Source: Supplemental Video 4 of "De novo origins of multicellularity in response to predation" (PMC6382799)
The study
The authors kept outcrossed populations of the unicellular green alga Chlamydomonas reinhardtii with or without the filter-feeding predator Paramecium tetraurelia for 50 weekly transfers, isolated clonal strains, and compared how these grow and reproduce.

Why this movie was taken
It is one of a set of time-lapses, one per strain, used to describe life cycles. By its number in the text, this is strain B2-10, isolated from population B2, which was kept with the predator; no label in the frames confirms this. The isolate was purified by repeated re-plating and is filmed in liquid TAP medium in a well of a 96-well plate, with the view near the centre and at the bottom of the well. Single panel, transmitted light, 200x; no fluorescent marker or stain is described, and green is the algae's own colour. The methods give one image every 30 min for 72 h, but the file has 91 frames, so the exact time per frame is unsure. No clock or scale bar is seen; the paper gives C. reinhardtii cells as about 10 µm across.

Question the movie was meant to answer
How do the cells of this strain grow and reproduce, and in what form are offspring released?

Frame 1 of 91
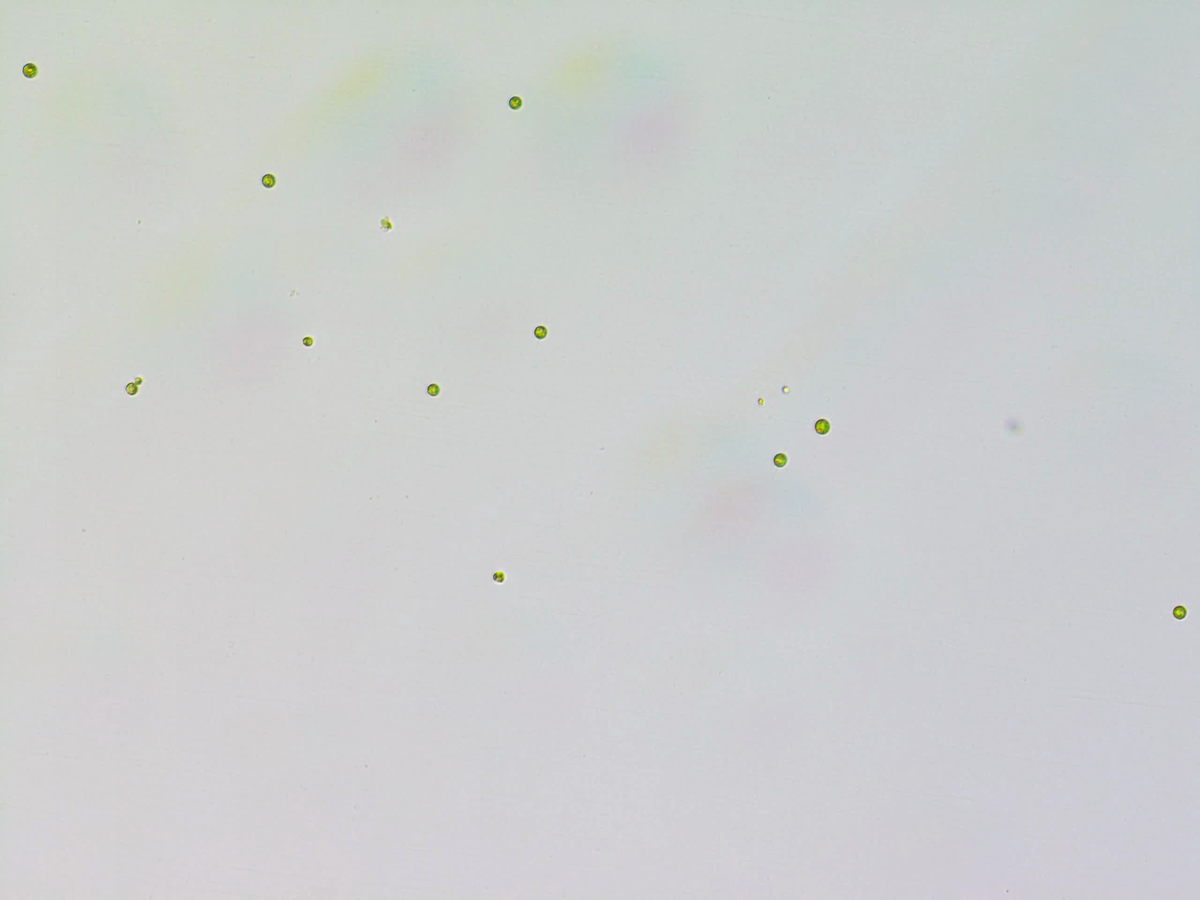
The system is a founding population of single *Chlamydomonas* cells, each about to show how it turns growth into offspring. About ten rounded green cells lie scattered on the well floor, mostly alone, so any group that appears later can be tested for growth from one founder rather than aggregation. Their colour is chlorophyll in the single cup-shaped chloroplast that fills much of each cell, and TAP medium adds acetate as a carbon source alongside photosynthesis.

In wild-type *C. reinhardtii*, a cell enlarges several-fold through a long G1, then divides in rapid succession by multiple fission inside the mother wall. The daughters secrete a lytic enzyme that opens this wall, and they swim off singly. If they stay held together by wall or matrix, the offspring are multicellular clusters, which could be too large for a filter feeder to swallow. The film tests which form this presumably predator-selected strain releases.

At present the cells differ modestly in diameter, so they are probably at different points in G1, and I see no clear cluster. One cell has a small body against it, whose origin is unclear. A few tiny, pale bodies are probably damaged cells or remnants. Flagella are not resolved, so motility cannot be judged yet.

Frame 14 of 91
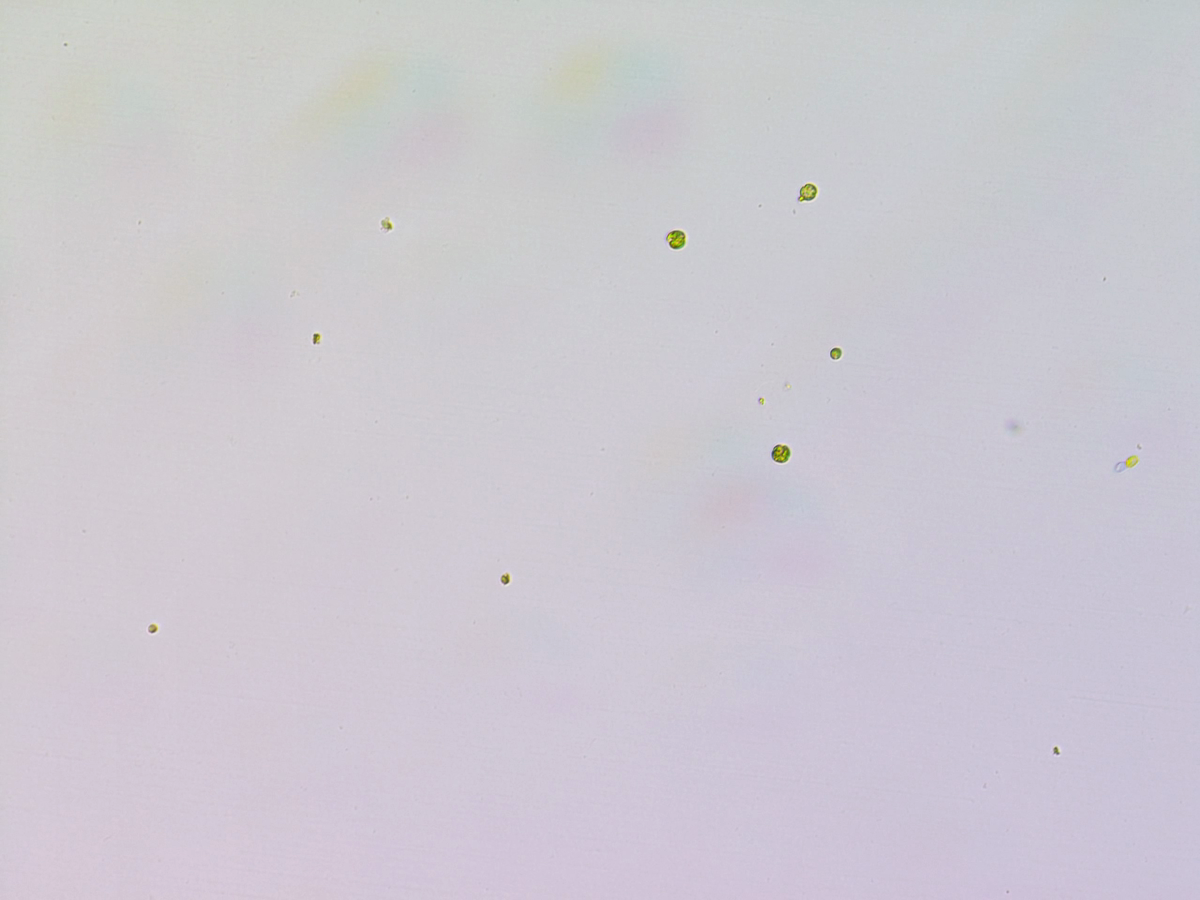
The founders are moving from growth into division, and the largest goes first, as expected if a cell must reach a critical size in G1 before it commits. That cell swells in place, then becomes lobed by frame 10, so it has divided within its own outline: its group arises from one founder, not aggregation. Its neighbour and another settled cell then enlarge and show internal partitions by now, consistent with multiple fission inside the mother wall. I can't count daughters reliably.

By the current frame the first group has left its site. Its daughters may have hatched and swum away singly, or the group may have moved intact; no release was caught. A pale, sac-like body beside an elongated green cell, newly in view elsewhere, could be a shed wall or a damaged cell.

Several founders relocated early while nearby remnants stayed put, which suggests swimming, though drift remains possible. The founder with an attached body has enlarged and turned paler and granular without clear cleavage.

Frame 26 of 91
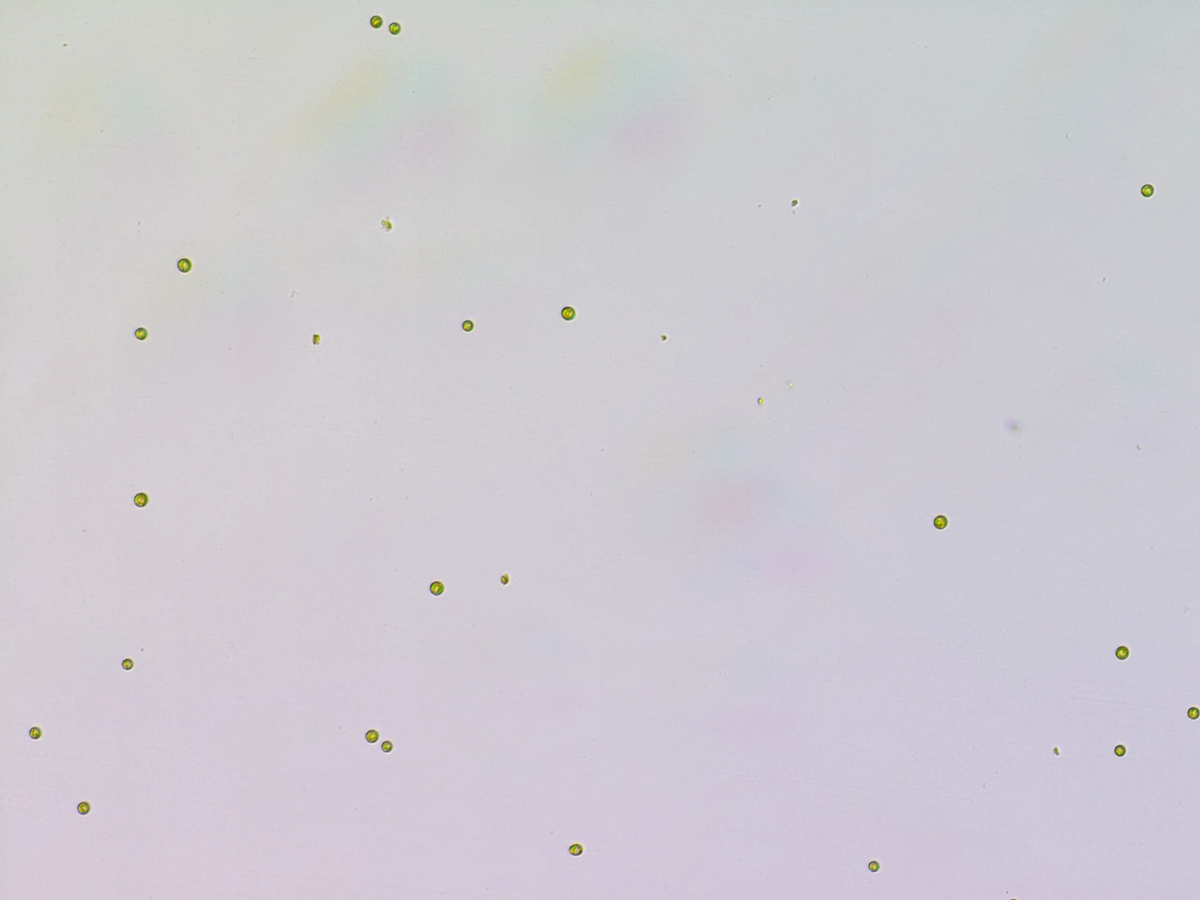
The strain is now releasing offspring as separate single cells, and these swim. The two partitioned mothers vanish from their sites in turn, one by frame 15 and the other by frame 18, the latter after standing as a few rounded lobes at frame 17. Meanwhile small, round green cells of fairly even size become common. No group of mother size is seen afterwards, so hatching is more likely than intact groups moving off, although wall opening falls between frames. The two close pairs now present have gaps between cells and are probably chance neighbours.

The granular founder also divides. It is clearly lobed by frame 15, and by frame 18 most of its lobes have gone, leaving a few unequal, pale bodies that stay side by side until frame 20. By frame 21 only a small remnant is left. This fits a brood released in stages, with some daughters slow, undersized or damaged.

Free cells occupy new positions in each frame while remnants stay fixed, which favours flagellar swimming over drift. Their number rises to about thirty near frame 20, then falls to about twenty, so cells are probably passing through the field and focal plane; the count doesn't measure brood size or death. Some cells are now somewhat larger, as expected for a new G1.

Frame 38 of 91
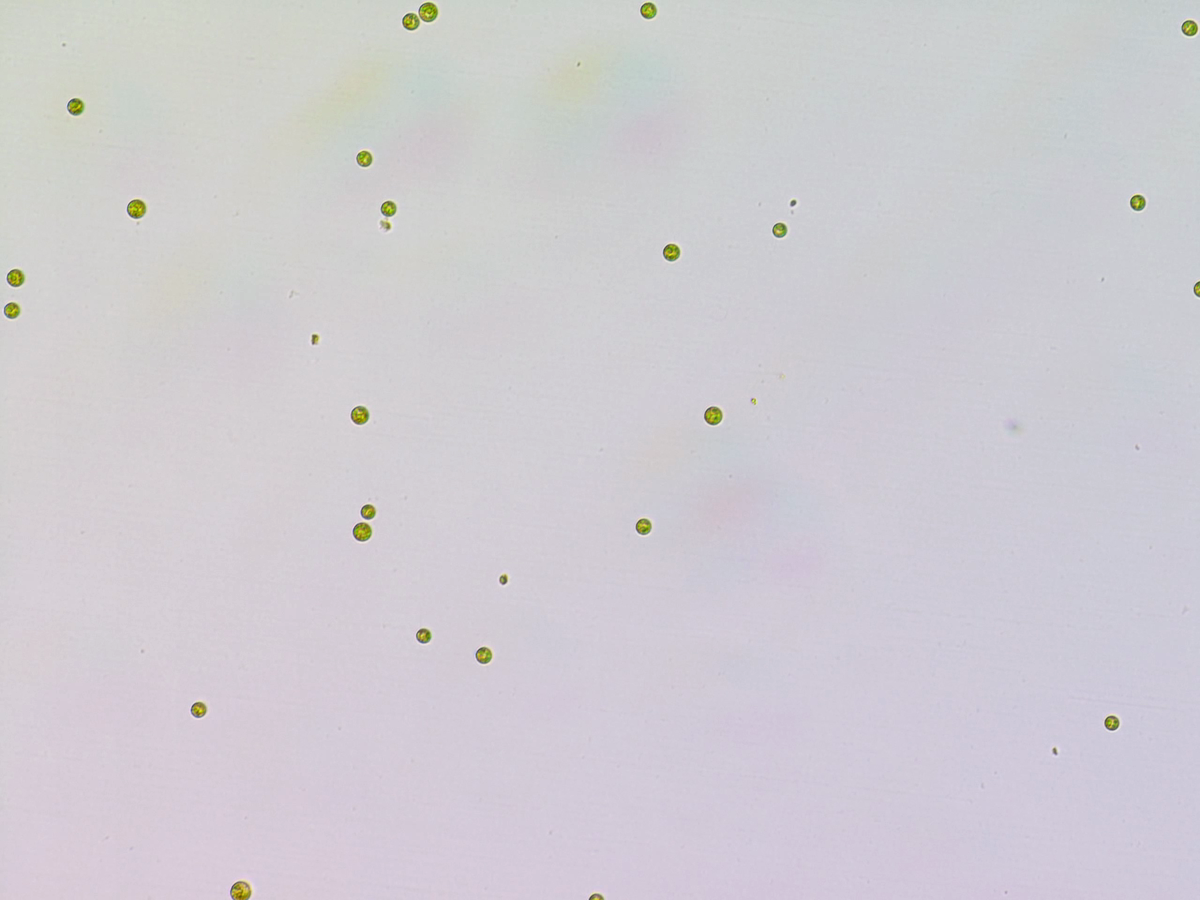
The daughters are in the growth phase (G1) of a new cycle, enlarging as free-swimming single cells. Individuals can't be followed, but the population has shifted: typical diameter is up by roughly a quarter, which about doubles cell volume, and the largest cells now stand out from the small ones of the last note. Photosynthesis and acetate uptake probably both feed this growth, and the cells stay green as the chloroplast enlarges with them. Small and large cells coexist, so the cycle is not tightly synchronised. The larger ones look granular inside, perhaps from starch or chloroplast folds, but I see no clear cleavage.

Cells change position in every frame, so growth has not stopped them moving. Close pairs form and are gone by the next view, which supports chance encounters over daughters held together. Numbers dip to about fourteen near frame 30, reach about thirty by frame 34, then return to about twenty with no dividing mother seen, so traffic through the field explains this better than births or deaths.

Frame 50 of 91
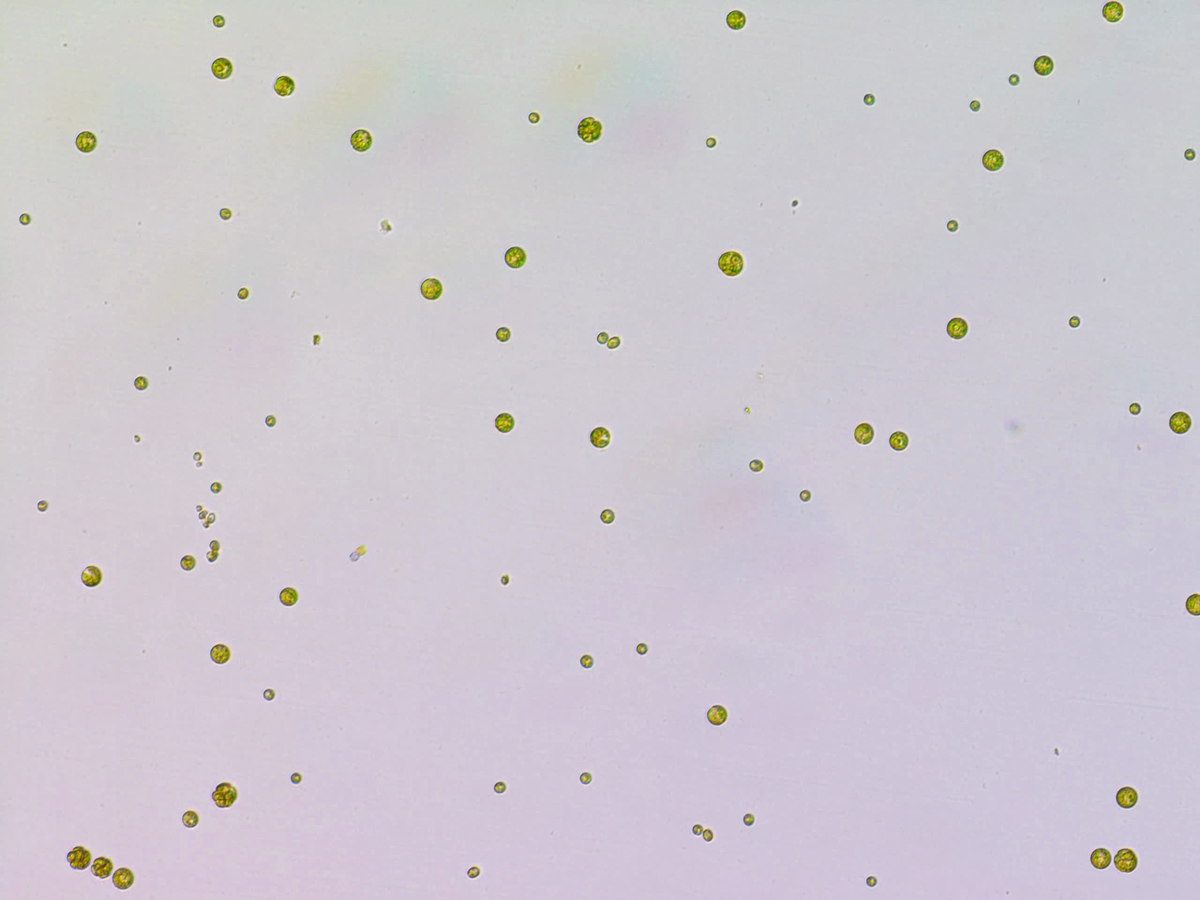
The population has reached its second round of division, and it again releases single cells. Enlarged cells stop swimming and hold their sites for several frames, as expected if flagella are resorbed before division, and several become lobed within their outlines. Most of those settled by frame 44 are gone by now, while small, round, separate cells have become common. They form a distinct size class at just over half the diameter of the large cells, so roughly a sixth to an eighth of the volume, which fits about three rapid divisions, though I can't count one brood.

The largest mother looks partitioned by frame 42, probably shifts by between two and three mother widths in the next interval, then stays put and bulges like a bunch of grapes by frame 48. By now it has broken up, leaving scattered bodies nearby, not an intact cluster. Some are tiny and pale, smaller than other newborns, so extra or uneven cleavage or damaged daughters are possible.

Newly lobed mothers remain, and the row in the corner is probably neighbouring mothers, not one colony. The rise to roughly seventy cells, mostly small ones, now points to births as well as traffic.

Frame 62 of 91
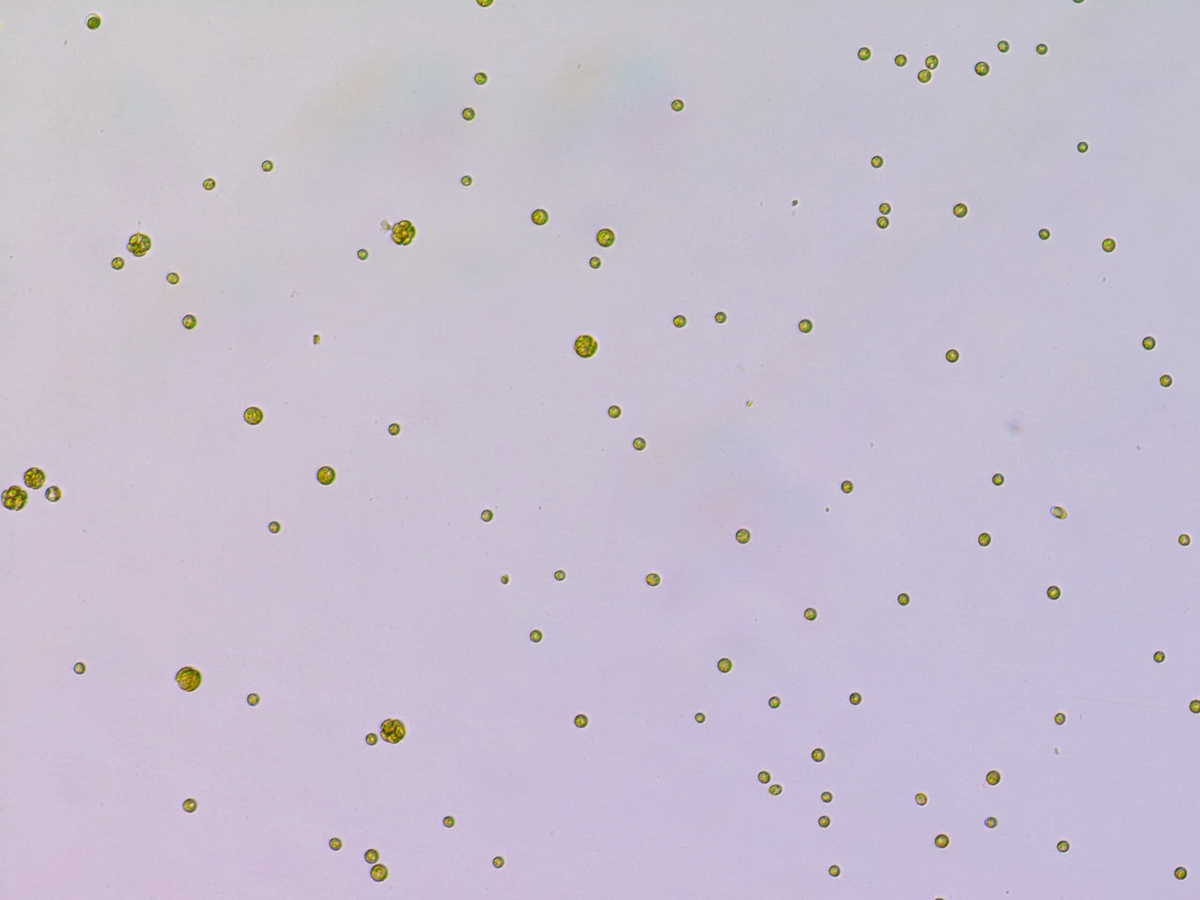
Most of the second generation has now finished dividing, and the daughters go free as separate cells. The clearest case is a mother that settles by frame 53 and stands as a rosette of bulging daughters from frame 56 to 58. It is gone by frame 59, with no intact group nearby. Cleavage and holding of the brood last several frames, but the final exit fits between two views, as expected if an enzyme suddenly opens the mother wall. The opening itself isn't seen.

Release isn't always that clean. Where the largest mother broke up, about four tiny, pale bodies stay loosely together until frame 53 and are gone by frame 54, so some undersized daughters probably separate late.

Large cells fall from over twenty to under ten while small, fairly even-sized cells come to dominate. Numbers in view peak near 130 at frame 58, then drop to about ninety-five, probably because daughters swim out of view.

A late group is still dividing. Two neighbours at the edge, and other mothers settled since about frame 58, now show distinct lobes. These rosettes look multicellular, but so far such groups have been a passing stage, probably inside the mother wall, not the released form.

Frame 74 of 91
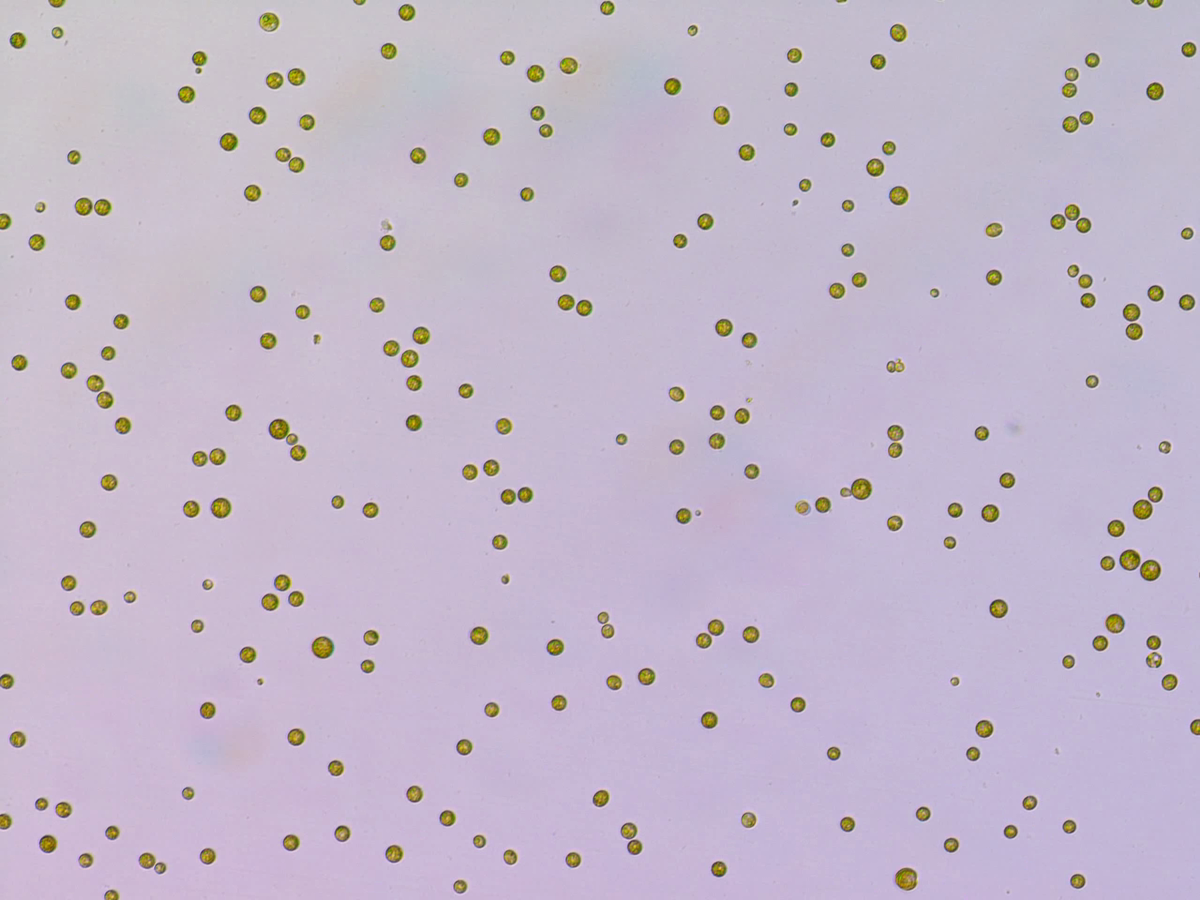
The late dividers finish releasing their broods, and most offspring re-enter G1 as free single cells. The two partitioned neighbours at the edge are gone by frame 65. Where another rosette stood, frame 64 shows only a small knot of little cells, some pale, and by frame 65 that has gone too; it is probably a brood just after hatching. One large mother, settled by frame 61, and a newcomer near the corner become clearly lobed by frame 64 and are gone by frame 68.

Held broods can also move without opening. Between frames 63 and 64 one rosette leaves a pale remnant behind and a similar one appears between two and three mother widths away, so a vacated site alone doesn't prove hatching.

A compact square of four equal, newborn-sized cells appears at frame 70, and a matching square lies far across the field at frame 71. Four chance neighbours would hardly form it twice, so this is either one mobile group of four or two separate broods. By frame 72 none is seen. Some siblings therefore stay together, at least briefly, after rounding up.

Typical diameter rises by nearly a fifth from frame 68, repeating the earlier growth phase. Numbers reach roughly 225, about double frame 68, probably through swimmers arriving or settling. Looser pairs and triplets keep changing, as chance neighbours would.

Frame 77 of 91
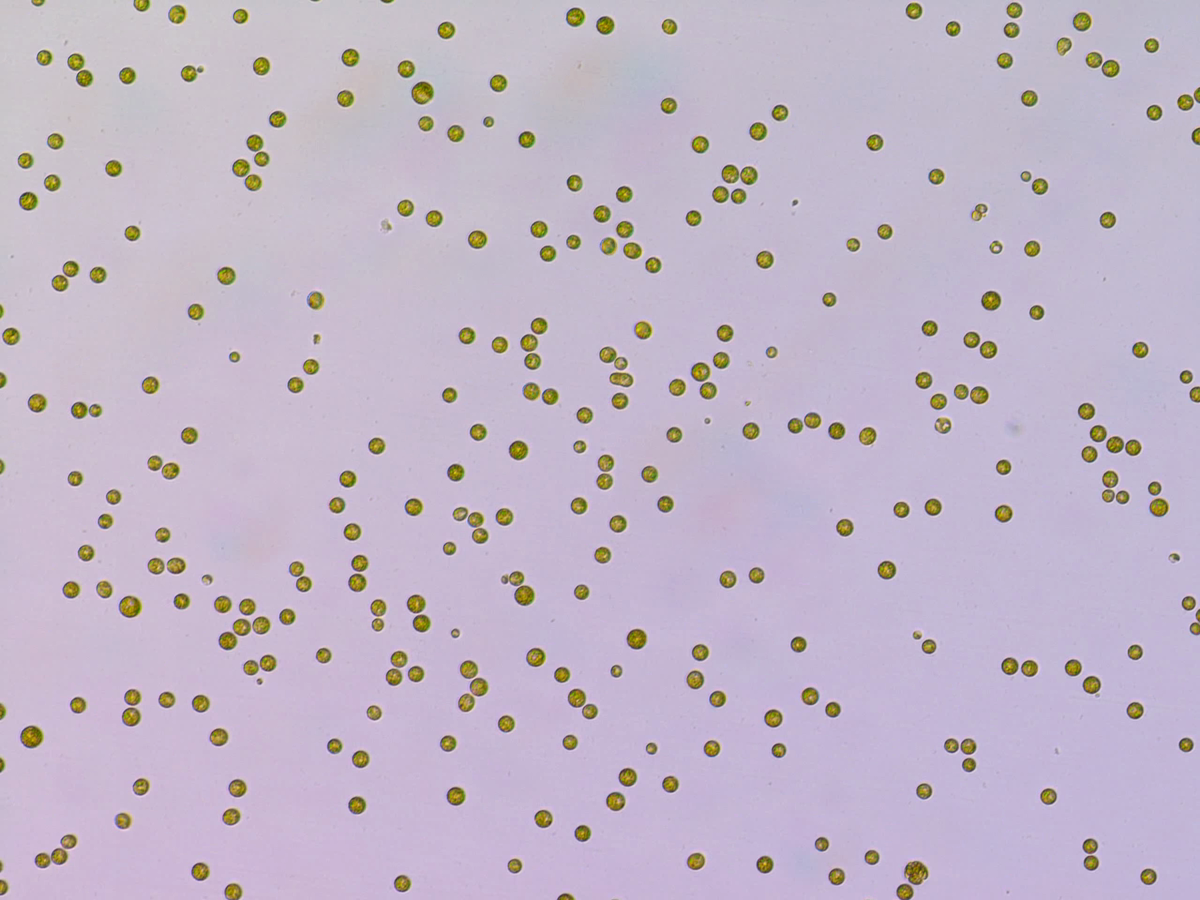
A third round of division is beginning, led again by a large cell, while most of the population is still in G1. A big, smooth mother near the edge becomes lobed by frame 75, at the same site, and remains a compact rosette now. Division has therefore cut up its contents within one view, and the brood is probably still held by the mother wall. Small cells lie beside it, but other free cells pass nearby, so I can't call this hatching.

Elsewhere, I see no other clear rosette. Free single cells of medium size dominate and rise to nearly 300 in view, too many for one unhatched brood to explain. The rise is in medium cells, not newborn-sized ones, so swimmers are probably still arriving or settling. Their positions keep changing, and the looser groups break up and re-form, as chance neighbours would.

A pale, two-lobed body among the free cells could be an incompletely separated pair or two touching cells. A few other bodies have clear, bubble-like interiors, perhaps vacuolated or dying cells.

